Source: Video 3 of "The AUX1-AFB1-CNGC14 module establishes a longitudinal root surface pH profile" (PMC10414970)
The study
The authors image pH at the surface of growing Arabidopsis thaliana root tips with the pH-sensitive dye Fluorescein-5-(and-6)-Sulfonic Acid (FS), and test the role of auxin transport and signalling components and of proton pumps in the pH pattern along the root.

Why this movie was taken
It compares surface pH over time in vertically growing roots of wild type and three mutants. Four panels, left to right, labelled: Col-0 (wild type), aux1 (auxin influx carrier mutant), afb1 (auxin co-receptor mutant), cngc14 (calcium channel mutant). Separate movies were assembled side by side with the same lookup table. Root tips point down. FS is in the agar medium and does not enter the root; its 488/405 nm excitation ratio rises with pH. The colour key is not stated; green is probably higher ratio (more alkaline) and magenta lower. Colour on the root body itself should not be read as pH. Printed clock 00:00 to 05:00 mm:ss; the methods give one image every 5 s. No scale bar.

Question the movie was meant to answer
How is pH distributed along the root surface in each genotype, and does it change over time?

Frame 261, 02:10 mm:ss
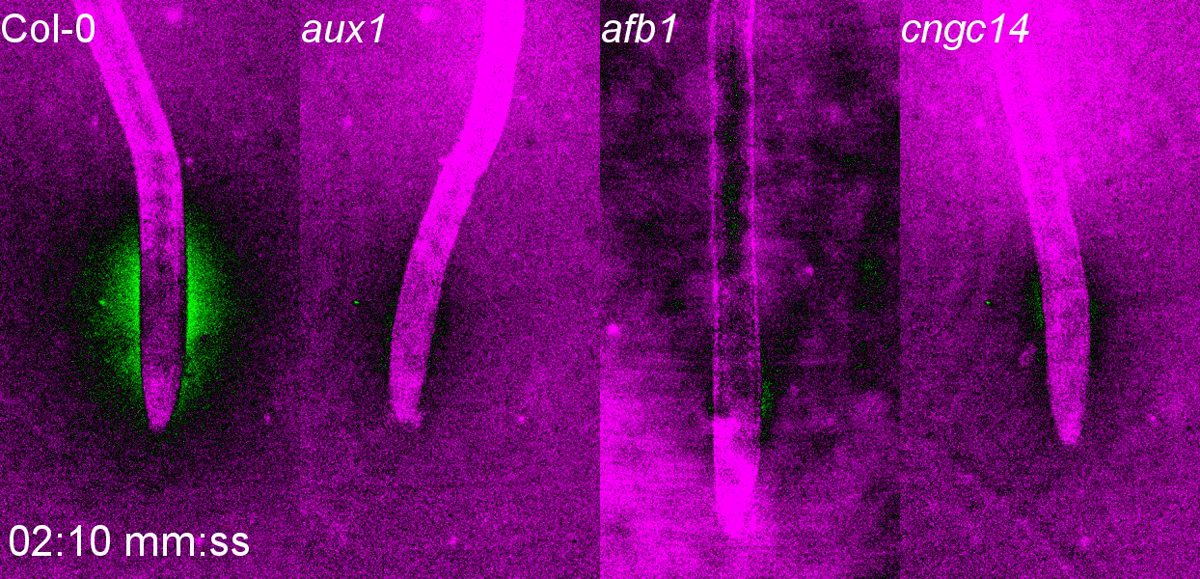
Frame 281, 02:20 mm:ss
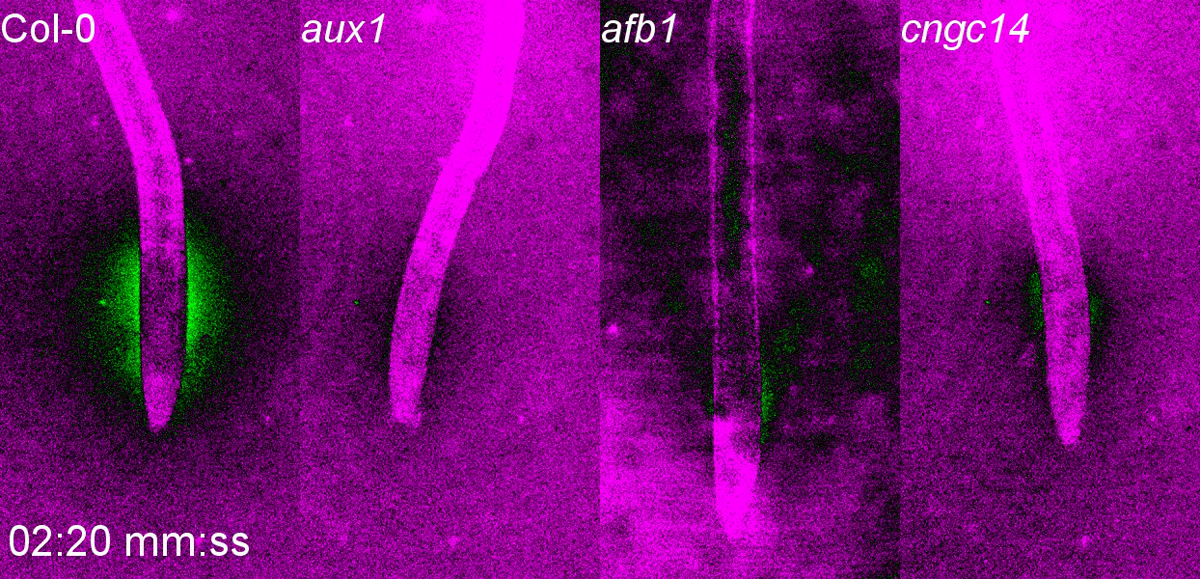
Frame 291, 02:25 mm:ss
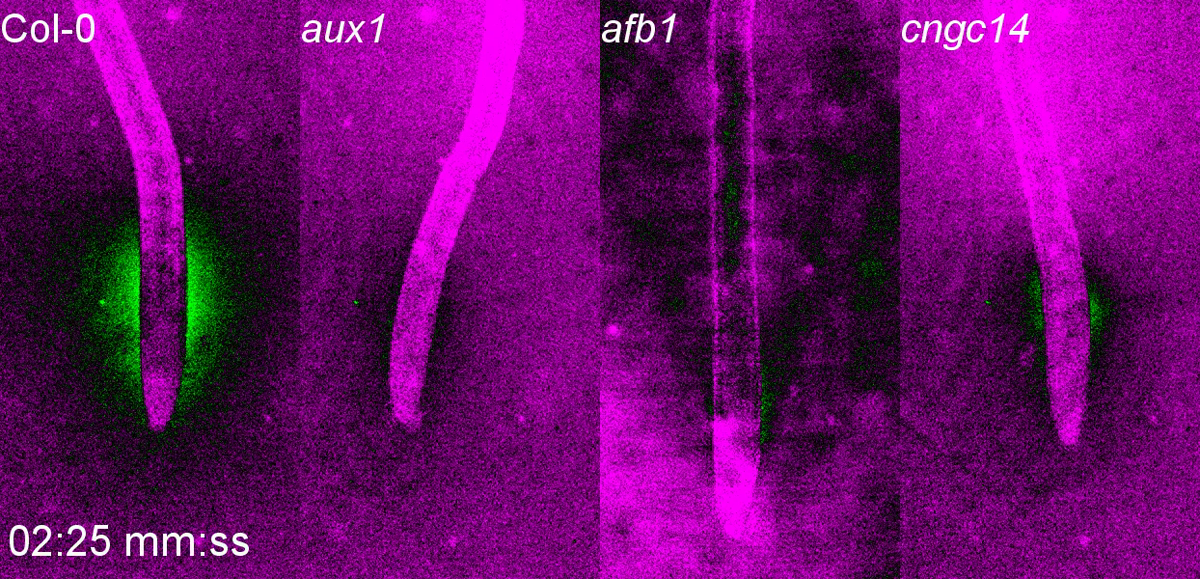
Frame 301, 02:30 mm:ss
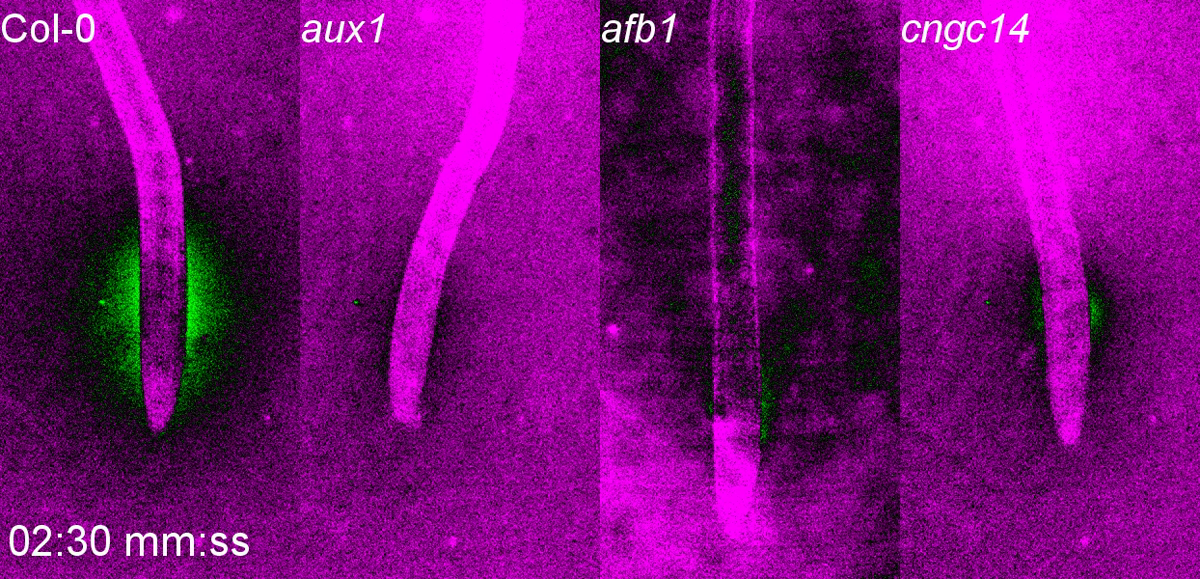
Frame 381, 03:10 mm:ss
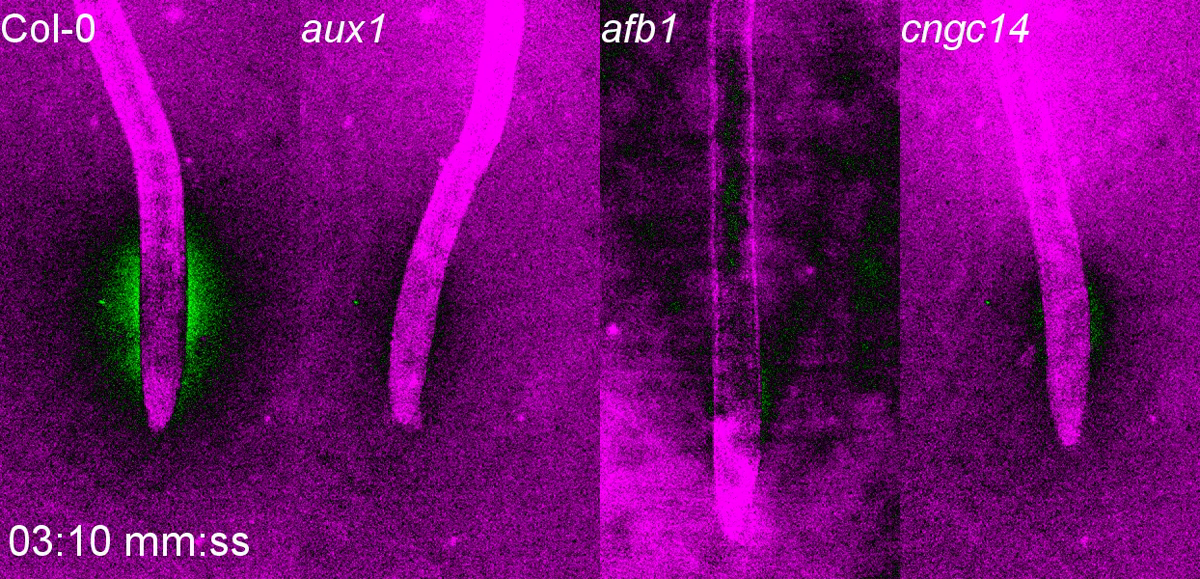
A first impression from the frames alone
After a shared rise, the two cngc14 flanks change in opposite directions. Seen: both flanks rise together at about 01:50-02:20. One then becomes strong while the other fades, the balance reverses by 03:35, and during the second burst the flank of the first loses signal while its opposite gains. Inference: opposite changes repeated across the root suggest competition for a shared resource, such as auxin redistributed between sides, or electrical coupling across the root. Independent random bursts on each side would not need to be anticorrelated. CNGC14-dependent calcium signalling may normally help balance the sides. With about two reversals in five minutes, chance is not excluded.

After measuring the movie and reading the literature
Mutant root's two sides briefly trade pH
In one Arabidopsis root lacking the calcium channel CNGC14, surface pH on the two sides moved in clearly opposite directions once in five minutes but showed no overall see-saw, while one longer movie of a normal root does show a see-saw that the paper already plots.

The reader saw the alkaline zones on the two sides of a vertically growing cngc14 root rise together and then change in opposite directions, and suggested that the sides compete and that CNGC14 normally balances them.

First, what speaks against it. Over five minutes the two flanks of this single root are not anticorrelated: r is about +0.1, and stays between +0.01 and +0.11 however the slow trend is removed. The test that the claim needs, long recordings of several mutant roots, cannot be run on the published movies.

The fluctuations themselves are real. There are 61 distinct images, the root edges do not move, and the changes sit on the flanks. Both flanks rise from about 95 to 145 s, the right three times as much. The right then briefly gains while the left slips; next both fall; the balance returns by 3:35 almost wholly because the right fades. Only the last half minute or so is clearly opposite, left rising and right falling at about 54 and 44 display units per minute. That is one clear event.

The same measurement does find a see-saw in Video 2, one wild-type root filmed for 50 minutes. With trends slower than a few minutes removed, the flanks are anticorrelated in 3 of 3 bands of the alkaline zone (-0.50 to -0.70) and in both halves; 8 of 10 separate five-minute windows are negative even without detrending. Sideways movement does not explain it. Limits: undetrended, the whole record is positive (+0.19 to +0.60); a slower filter gives weaker, non-significant values; and the second wild-type root, in Video 3, moves mostly in common (+0.75), with opposed fast steps. Clear antiphase is thus in 1 of 2 wild-type roots.

Does the mutant differ? Raw, it falls inside the wild-type range: 21-28% of windows are at least as positive, and side-to-side swings are of similar size. With a 60-s filter it lies above 95% of them, so it may alternate less. One root per genotype cannot settle this. The proposed balancing role of CNGC14 gains no support, because the Video 2 wild-type root is just as unbalanced from side to side. Competition for auxin and electrical coupling are untested: nothing here reads either.

The paper describes the wild-type fluctuations, citing earlier work, and Fig 5e plots left, right and their ratio, alternating in sign. It does not plot vertical cngc14 flanks. Nearest opened work is that figure.

My verdict: about even between a short sample of a known wild-type behaviour and independent flank events. What is left is a question about whether alternation needs CNGC14.

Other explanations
1. Independent events on each flank in cngc14, opposite by chance (about 40%). For: r never negative at any filter; the right flank's main event is local; aux1 also has a small one-sided rise. Against: late slopes are large and opposite, but this is one event.
2. Competition for auxin or electrical coupling as the specific cause in cngc14 (about 10-15%, a subset of the best explanation). For: Col-0 antiphase in 1 root; the paper's text on gravistimulated Col-0 reports gain on the lower and loss on the upper side. Against: no auxin or voltage readout; the main burst is shared.
3. CNGC14 normally balances the sides (under 10%). Against: the Video 2 Col-0 root, channel intact, has equal or larger imbalances. One root each, so not excluded.
4. Movement, tilt, light drift, shared noise or splicing (under 5%). Against: checks.

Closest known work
Nearest opened: PMC10414970 (source paper), Fig 5e, left/right alternation in Col-0. Left as new: only a 5-min measurement of one cngc14 root, with one clear opposite spell and no net anticorrelation; plus correlation values for Video 2.
PMC10468202 (eLife Insight, passages read): CNGC14 needed for the alkaline domain; no left-right alternation in those passages.
PMC8153425 (opened, passages): model of root circumnutation with unequal growth on two sides; lists Shabala and Newman 1997, 'Proton and calcium flux oscillations in the elongation region correlate with root nutation', not opened, a lead only.
Monshausen et al. 2011 and Shih et al. 2015: known here only through the source paper's citations; searches did not return them.

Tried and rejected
Sideways movement in cngc14 and Video 2. Drifting light. Shared noise between panels: row noise and static patterns uncorrelated; background brightness weakly correlated, -0.28 to 0.33. Anticorrelation hidden in one band or strip width: of eight bands, the strongest was rows 240-264 at the upper edge of the domain (r = -0.54 after heavy smoothing, shift P 0.04), one of many tests; three others were -0.23 to -0.34 and not low against shifts. Detrending cngc14: r stays +0.01 to +0.11. aux1: +0.11 to +0.29. afb1, crude fixed strips on an uneven background: +0.04 to +0.34.

